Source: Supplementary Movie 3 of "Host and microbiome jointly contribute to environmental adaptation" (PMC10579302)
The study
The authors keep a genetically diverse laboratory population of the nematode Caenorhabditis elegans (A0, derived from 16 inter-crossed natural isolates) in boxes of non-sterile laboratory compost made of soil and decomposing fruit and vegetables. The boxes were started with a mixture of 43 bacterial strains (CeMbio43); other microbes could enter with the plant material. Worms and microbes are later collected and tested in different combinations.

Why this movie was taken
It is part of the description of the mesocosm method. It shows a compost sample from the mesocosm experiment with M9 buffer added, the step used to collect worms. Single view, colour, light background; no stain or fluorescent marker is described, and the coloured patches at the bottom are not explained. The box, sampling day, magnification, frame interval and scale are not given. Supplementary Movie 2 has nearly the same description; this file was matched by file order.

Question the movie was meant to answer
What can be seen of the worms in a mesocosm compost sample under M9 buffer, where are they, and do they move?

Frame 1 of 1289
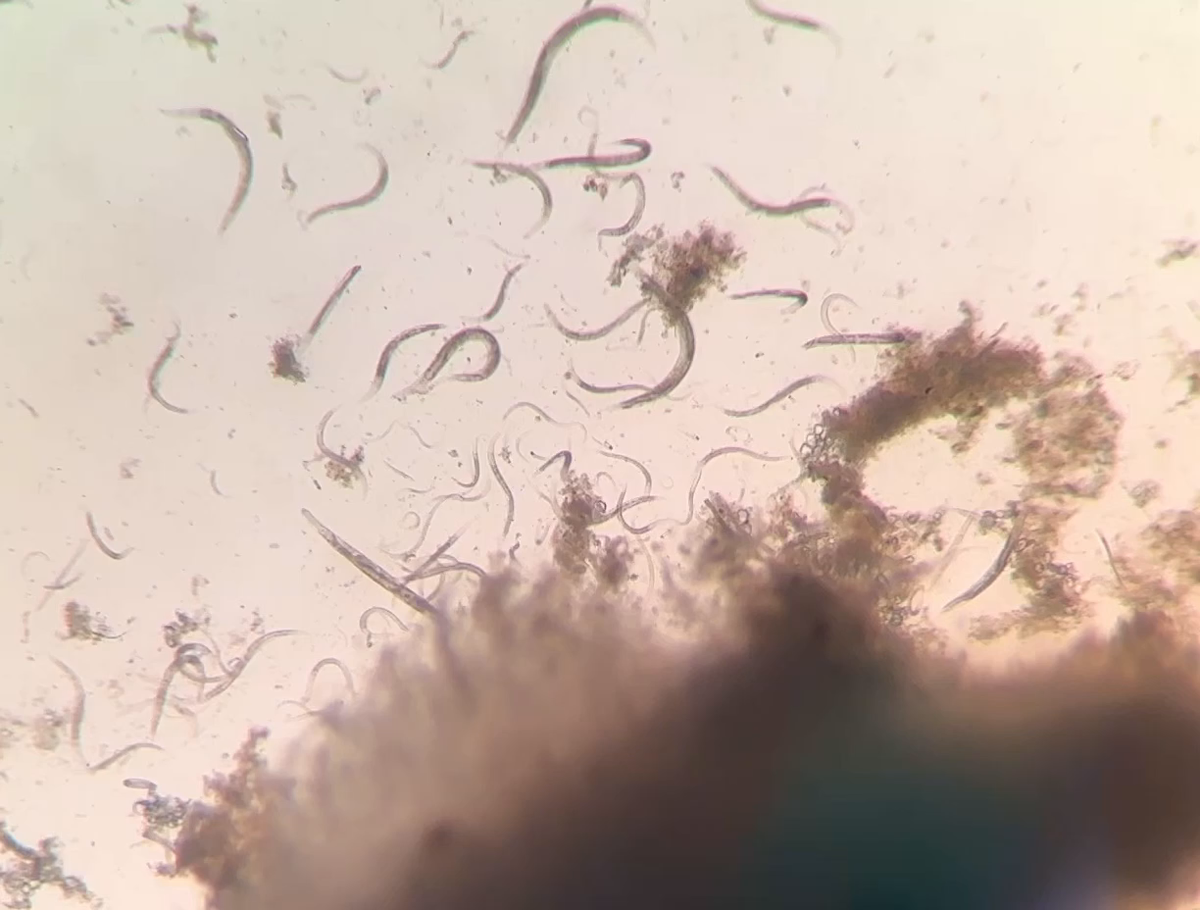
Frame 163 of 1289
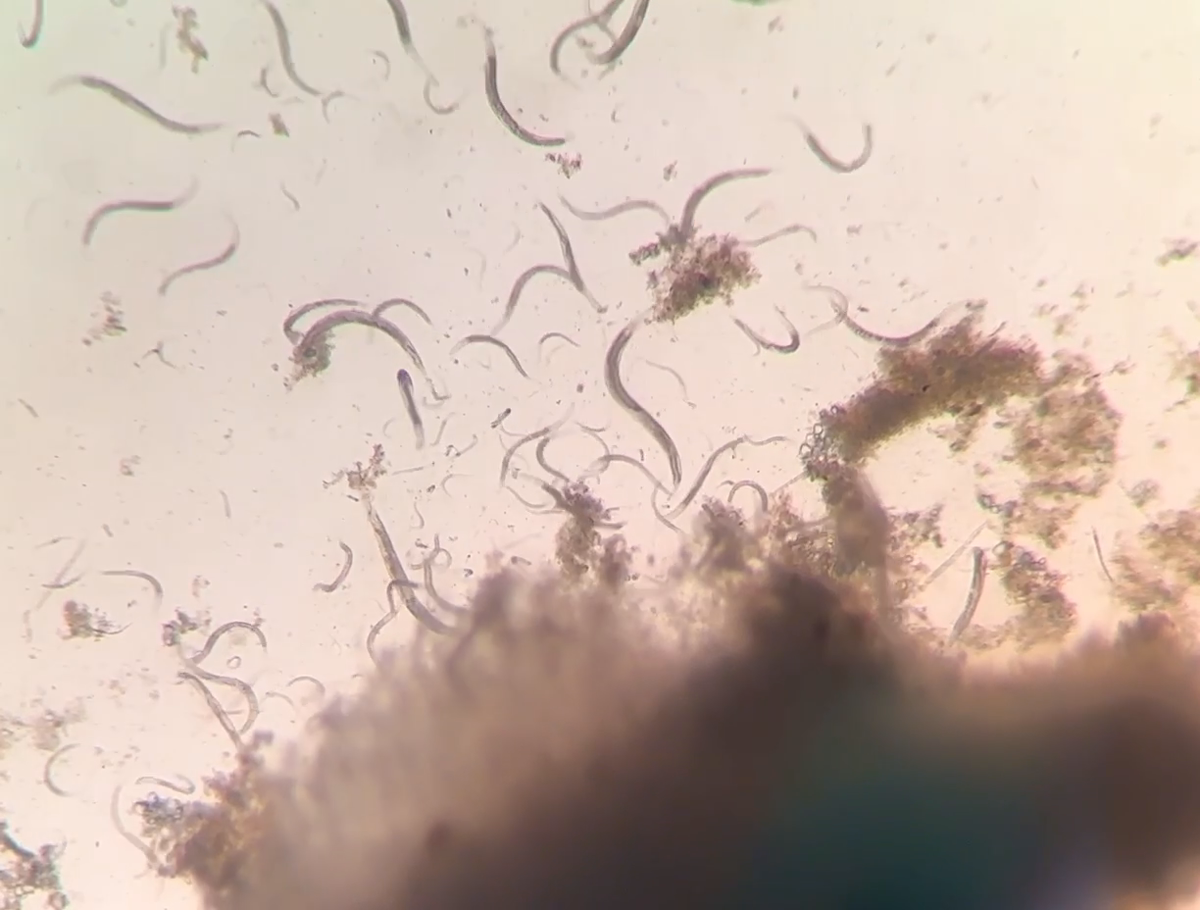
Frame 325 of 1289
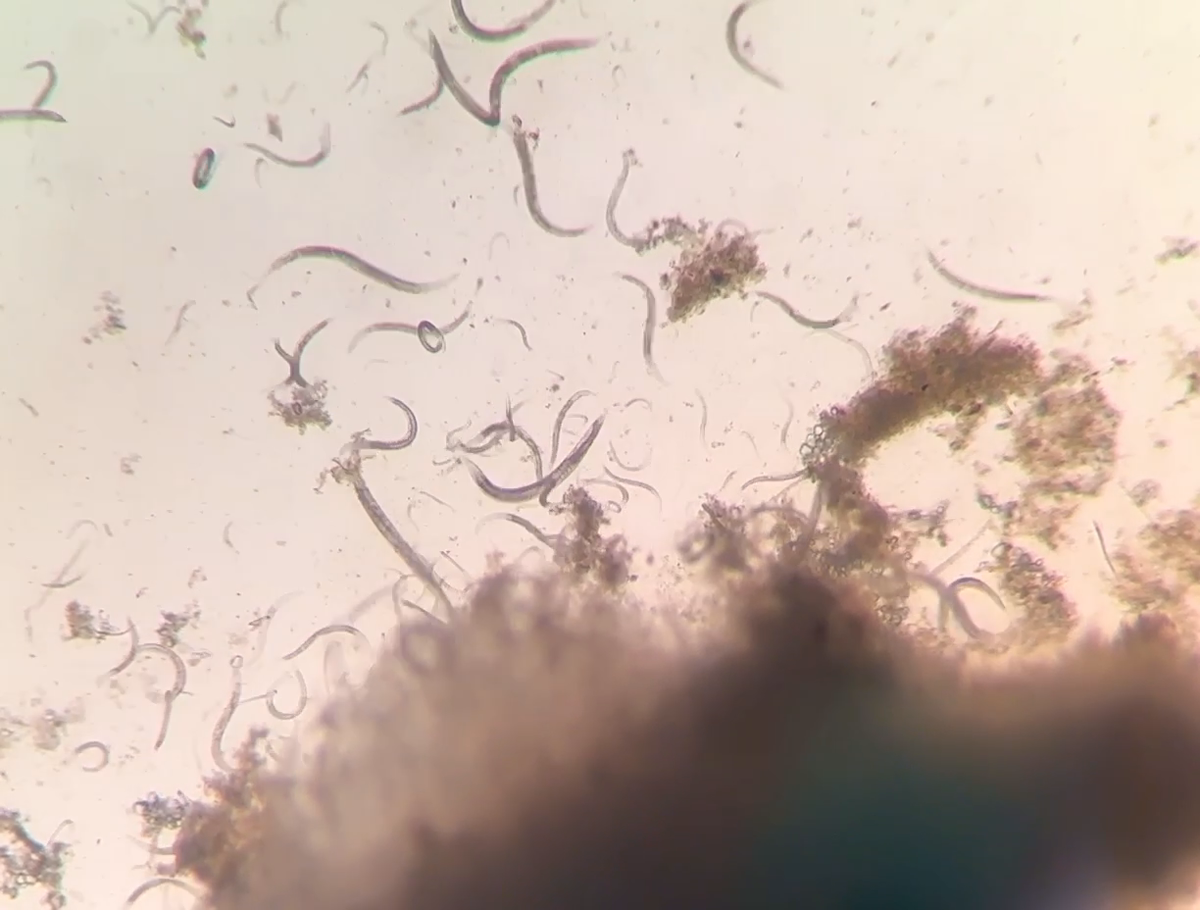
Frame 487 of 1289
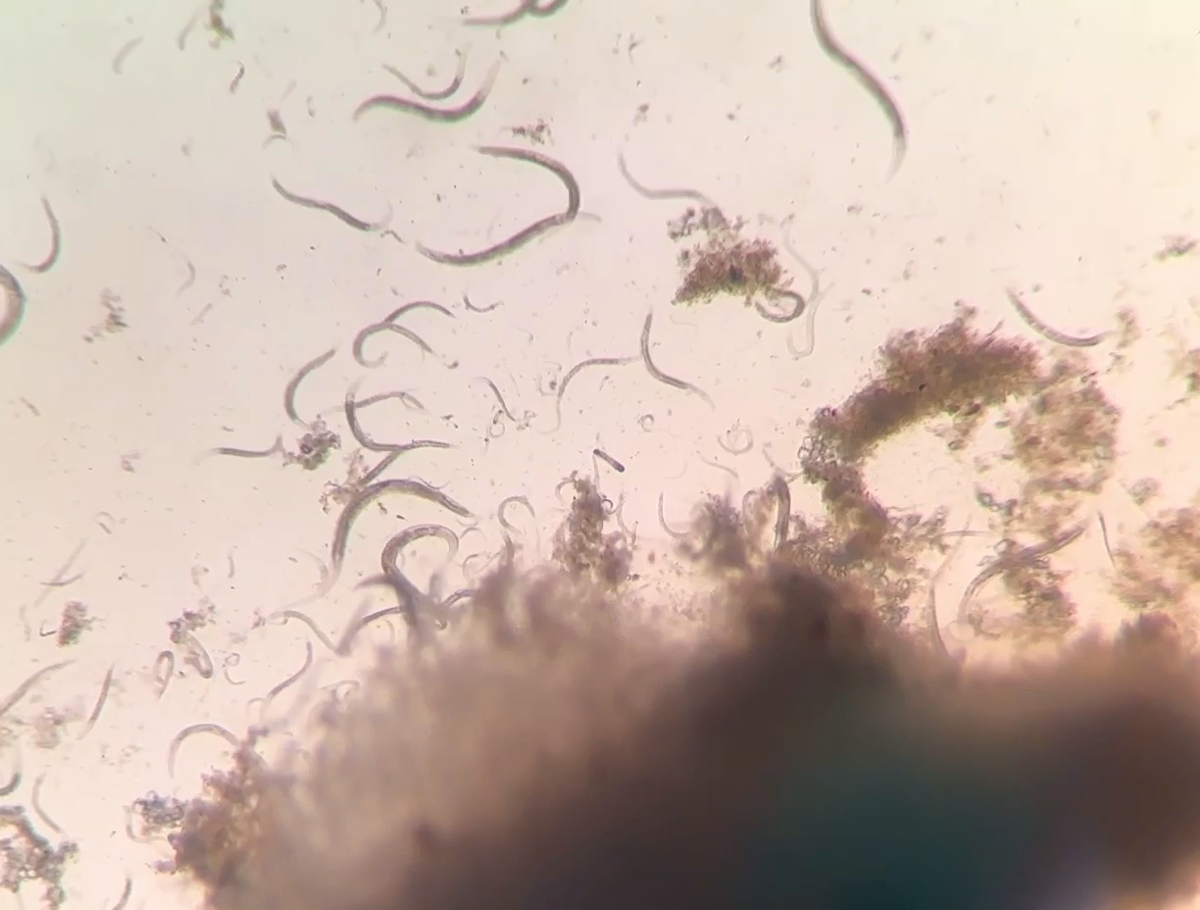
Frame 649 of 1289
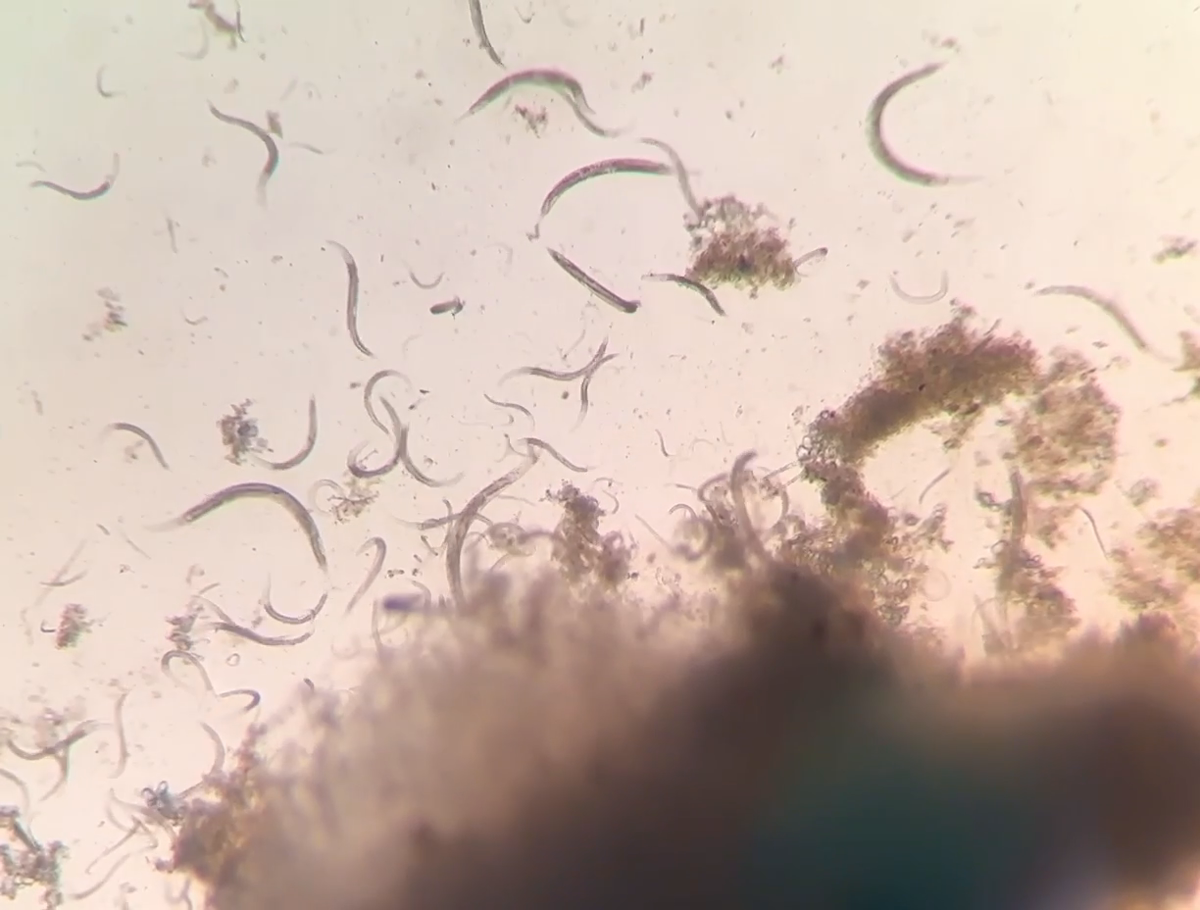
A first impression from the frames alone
Worm-visited debris pieces move in different directions while the main compost stays fixed. Seen: before the sample starts to slide, the small tuft shifts step by step toward the compost (about frames 184-515) and then sideways (552-658). The floating clump shifts and turns slightly, the other way. The main mass and ring of debris barely move. Worms repeatedly beat against both pieces. Inference: opposite drifts argue against bulk flow and for worms pulling or pushing the debris. Such net transport could move attached microbes through wet compost, which goes beyond the local flexing described in the notes.

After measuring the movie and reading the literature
Swimming worms move some loose compost crumbs
In buffer-flooded compost, 3 of 13 tracked debris crumbs visibly shifted with worms pressing on, curling round or strung to them, against or apart from the weak drift nearby, but most crumbs with worms close by hardly moved.

Two limits come first. No frame set without worms exists for the tuft (worms near it in 97% of frames), and my test of worm direction against its coarse motion was not significant; for the clump, 6 of 7 windows lean toward the worm side, against pushing. What follows rests on tracked positions, the flow comparison and visible contact events.

When compost is flooded with buffer, swimming worms meet loose crumbs. The tuft's motion is real: before the sample slides it goes about 100 px down and 60 px left, roughly one to two of its own widths. Four other detached pieces stay within about 9 px; another, upL, moved about 30 px, and I did not examine why. Worm-free specks near the tuft creep slightly away from the compost. While the tuft took its largest step, 65 px down in frames 187-280, none of nine nearby specks went down more than 0.5 px. Some specks elsewhere rose up to 91 px, so free drift is not small, but it runs the other way.

The main step has a visible partner. At frames 199-217 an adult arches over the tuft, its body bows down and the tuft goes with it; at 541-658 a worm stays on its right and it goes left. The course changes with the worms present, so this is not carriage toward the compost.

The clump shifts 33 px right, 11 px up and rotates. It first moved down, so 'opposite drift' is only partly right, and a worm cause is unproven.

In Movie 2, probably the same sample, 2 of 6 tracked pieces moved under a worm: one joined by a strand moved about 27 px toward an adult, then about 8 px when touched again; another moved as a worm curled round it and later rested. The timing is loose: the first stopped before the worm swung clear and was touched for some time before its second move. A third moved late, cause unseen; three stayed within about 5 px despite spells with worms close by. Proximity is therefore not enough. That resting pieces are stuck is inferred, and contact force cannot be separated from close-range flow.

In all, 3 of 13 pieces were seen moving with a worm acting on them. The paper uses the movies only to show proliferating or released worms. The nearest opened paper shows worms spreading bacteria by shedding on agar. Crumbs shifted by C. elegans were not found in print, but are mechanically expected. Microbial transport is untested; labelled crumbs with live and paralysed worms would decide it.

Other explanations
1. Bulk flow, evaporation or tilt: about 6% as main cause for the tuft, about 25% for the clump. For: real speck drift away from the compost, some specks rising up to 91 px, and the clump's later upward part agrees with it. Against: tuft goes against it; local specks do not follow.
2. Stage or camera drift: about 1%; four detached pieces stay within about 9 px.
3. Worm-made near-field flow without touch: about 20% as an important contributor; not separable from contact in this movie, and still worm-driven.
4. Tracker artefact from overlap: about 2% for the tuft's net shift (visible in crops); likely enough for the stroke-scale correlation that I do not use it.
5. Settling, buoyancy or unseen threads: about 6% for the tuft, about 20% for the clump. Against for the tuft: abrupt step under a worm body, later sideways course.
6. Directed carrying toward compost: about 3%; the tuft ends by moving sideways.

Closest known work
Nearest opened: PMC4136108 (passages): C. elegans increases spread of bacteria on agar by shedding and transmission, and cites mechanical vectoring and transport from manure to vegetables. Same: worms relocate microbes. Differs: gut and shedding on agar; no debris moved in liquid. What is left as new: tracked crumbs being shifted by worms in flooded compost, without any shown microbial cargo.
PMC12542687 (opened passages): review listing nematode-mediated transport of soil bacteria; no crumb-moving in the passages read.
PMC3898767 (opened passages): Leucobacter Verde1 sticks worms together by their tails in liquid; related to worms stuck to material, no debris transport in the passages read.
Abstract only: PMC11302229 (bacteria on the cuticle); PMC13014229 (algae move large passive particles by bioconvection); PMC9378696 (algae move colloids); PMC3321014, PMC3230619 (bioturbation).
No paper tracking debris shoved or towed by C. elegans was found in 10 searches of titles and abstracts (21, 22, 26-28, 31-33, 37, 38), which cover open papers only.

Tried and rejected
Worm direction versus coarse displacement: not significant for either piece, and the clump leans the wrong way. Stroke-scale correlation: beyond circular shifts in 4 of 5 overlapping windows, p 0.27 in the fifth; not used because tracker error can produce the same anti-correlation. First Movie 2 tracking: ends ran into the camera pan and d4 was worms, not debris; discarded for a check (f1-520). Movie 2 end section (f1258-1360): still settling and templates lost, not used; an adult coated in debris is seen there. Carriage toward the compost: rejected, later course is sideways. Not run, calls used up: worm contact for upL, a hand-scored contact log, and specks at matched depth. No physical speeds: scale and frame interval unknown.

